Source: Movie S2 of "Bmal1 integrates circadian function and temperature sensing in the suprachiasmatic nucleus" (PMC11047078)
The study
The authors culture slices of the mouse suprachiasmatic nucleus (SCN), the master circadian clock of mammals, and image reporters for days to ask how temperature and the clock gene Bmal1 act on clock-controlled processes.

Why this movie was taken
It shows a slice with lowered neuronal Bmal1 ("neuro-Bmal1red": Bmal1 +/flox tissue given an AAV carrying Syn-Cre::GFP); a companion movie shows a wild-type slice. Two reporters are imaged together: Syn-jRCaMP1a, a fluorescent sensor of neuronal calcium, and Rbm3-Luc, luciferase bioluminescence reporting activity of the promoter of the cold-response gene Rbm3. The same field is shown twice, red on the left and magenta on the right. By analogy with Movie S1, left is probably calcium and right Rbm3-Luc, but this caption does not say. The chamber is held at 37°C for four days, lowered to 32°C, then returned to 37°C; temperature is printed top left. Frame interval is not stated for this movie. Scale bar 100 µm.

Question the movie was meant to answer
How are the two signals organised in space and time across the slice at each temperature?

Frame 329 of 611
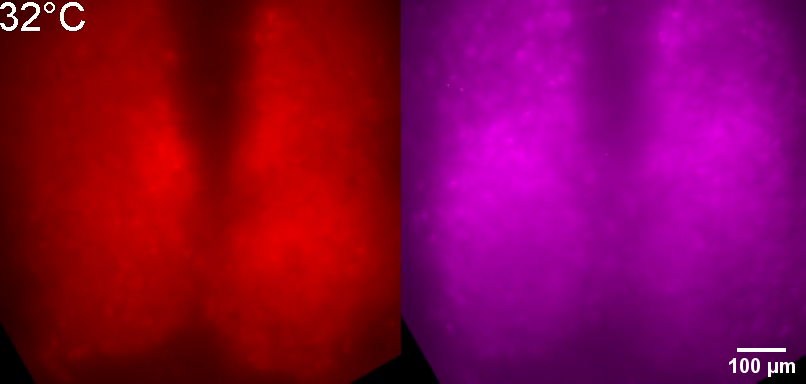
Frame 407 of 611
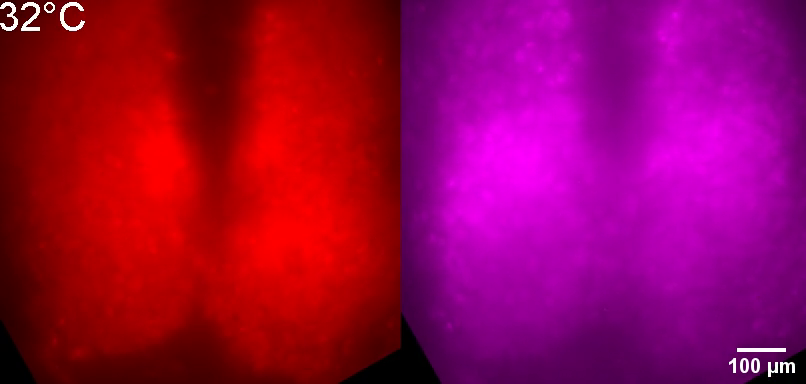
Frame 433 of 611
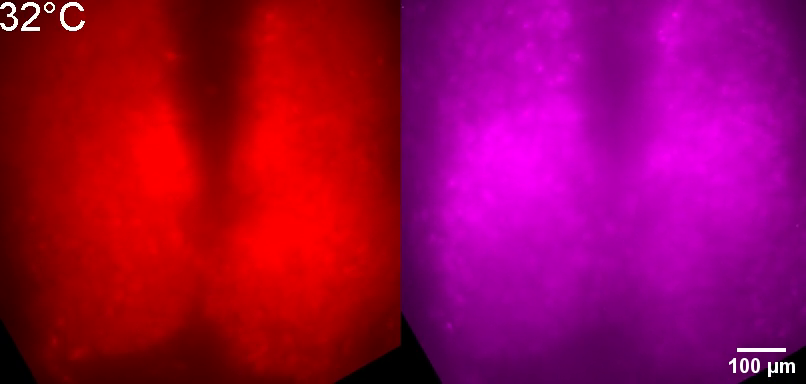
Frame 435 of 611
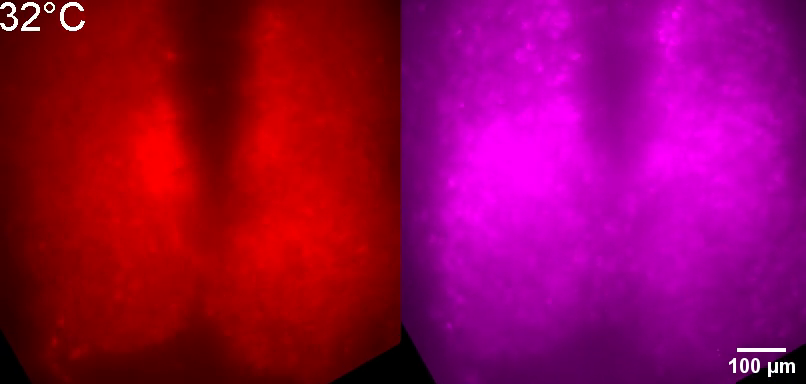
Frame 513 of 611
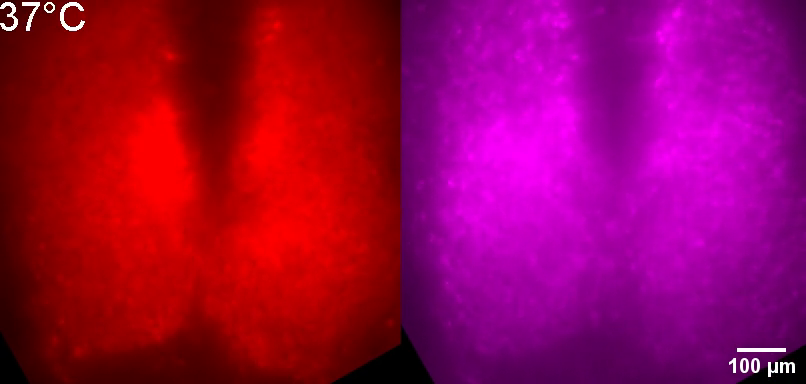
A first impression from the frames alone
Cooling separates dorsal and ventral calcium phase, and warmth does not immediately rejoin them. Dorsal calcium crests before ventral in successive cold cycles (about 300 vs 313-318, 347-355 vs 359-365, 395-405 vs 409-413) and again after rewarming (about 490 vs 497-509), although regions peaked almost together early on. The repeated order suggests a stable phase gap rather than drift. Coupling weakened by low Bmal1 plus cold could produce it, as could an exaggerated normal phase wave. Synchrony was already loosening before cooling and the rhythm is only about 1% of signal, so time in culture is a competing cause.

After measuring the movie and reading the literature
Clock regions drift apart before cooling begins
In one brain-clock slice with reduced Bmal1, upper and lower regions peak hours apart in the cold and stay apart after rewarming, as the authors report, but the timing had already begun to spread at normal temperature.

The deciding control, a low-Bmal1 slice never cooled, does not exist among these movies, so what follows describes one slice and leaves cause open.

The suprachiasmatic nucleus normally keeps its neurons in a tight daily sequence. The first reader saw dorsal calcium peaking before ventral in the cold and after rewarming. That is real in both nuclei. On the right, dorsal/mid tissue beside the ventricle peaks at frames 299, 341 and 389 and ventral at 319, 365 and 415; after rewarming the gap is 16 frames in three cycles. Fitted leads are about 10 h right and 7 h left in the cold, and about 7 h on both sides afterwards. The wild-type movie keeps lags within about an hour throughout and variance never above 0.024.

That cooling is what separates them is less secure. Calcium phase variance rises from 0.084 to 0.308 while the chamber is still at 37°C. It rises in both nuclei, survives removal of a bright patch and a change of detrending, and far exceeds a common-phase surrogate; Rbm3-Luc rises too, from 0.062 to 0.179, though barely on the right. Amplitude falls more than threefold over the same days. On the right the dorsal lead opens from 1.8 to 5.6 h before cooling.

Several measurements oppose drift as the whole story. The left nucleus has ventral leading by 3.4 h just before cooling. Variance steps at cooling in left calcium (0.169 to 0.624) and right Rbm3-Luc (0.081 to 0.478), though not in right calcium or left Rbm3-Luc. The field was repositioned then and the patch vanished, so the left step is unsafe. The gap is not simply stable either: the right widens, then narrows. The 37°C movie S1 loosens as well, so time may contribute. My account is weakening already under way, to which cold adds; weakened coupling and Bmal1's role are inferred.

The finding itself is the paper's. The S2 legend says organisation is impaired at 32°C and not restored; Fig. S7 plots it with a replicated rise in variance, and Fig. 5 does so for Rbm3-Luc. Fig. S6 reports normal baseline variance, below 0.1 in five slices, matching only my earliest window. Figs 3C and 4A show damping during baseline without comment. TTX gives the same ventral delay (described in PMC5290527); deep cooling gives the opposite on rewarming (PMC10700853). What remains new is a caution about timing in one slice.

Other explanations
1. Cooling alone triggers the split in low-Bmal1 tissue (authors' reading), about 0.3. For: replicated variance in Fig. S7B; steps in 2 of 4 nucleus-by-reporter traces. Against: spread and amplitude loss precede cooling here.
2. Time under observation or slice/reporter decline, independent of Bmal1, about 0.25, overlapping the best account. For: S1 at constant 37°C loosens too (0.105 to 0.211), mainly at its dorsal border; its genotype is not stated. Against: S3 keeps variance 0.009-0.024 over about 20 days.
3. Exaggerated normal phase wave: not separable from weakened coupling. Same direction as the right baseline, but wild-type lag is near zero in my boxes.
4. Noise or detrending, below 0.1: surrogates at most 0.008 against 0.08-0.52. Those surrogates use fit residuals, so they understate slow trend errors.
5. Optics (repositioning, vanished patch, saturation, scatter): makes the left pre/post step unsafe; cannot explain offsets within a fixed segment in both nuclei.

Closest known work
PMC11047078 (source, opened): the same phenomenon, replicated; rising dispersion before cooling not described.
PMC5290527 (passages opened), nearest outside paper: recounts that TTX dissociates dorsal and ventral SCN calcium rhythms with ventral delayed. Same variable and direction; drug instead of cold and low Bmal1.
PMC10700853 (passages opened): cooled and rewarmed SCN slices; after 15°C dorsal and ventral calcium are nearly in phase, then regain their normal relation. Opposite outcome, deeper cold.
PMC4759822 (passages opened): PER2::LUC waves switch mode after a 38.5°C pulse.
PMC13645230 (passages opened): model with an 8.6 h dorsal-ventral gap; theory only.
PMC5562299 (abstract opening only): network dependence of SCN calcium rhythms.
Left as new: only the pre-cooling loosening, in one slice.

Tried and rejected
Pure drift with no cooling effect: rejected as the full account, since 2 of 4 nucleus-by-reporter traces step at cooling. A growing dorsal lead in both nuclei before cooling: rejected, left goes to -3.4 h. Bright-patch artefact as cause of the pre-cooling rise: rejected, it survives exclusion. Periventricular strips and true dorsal-most boxes as the dorsal region: out of phase or arrhythmic from the start. S1 lag boxes: fell on weakly rhythmic tissue, so only S1 phase maps were used. Whole-segment fits blur the drift; 45-h windows used instead.

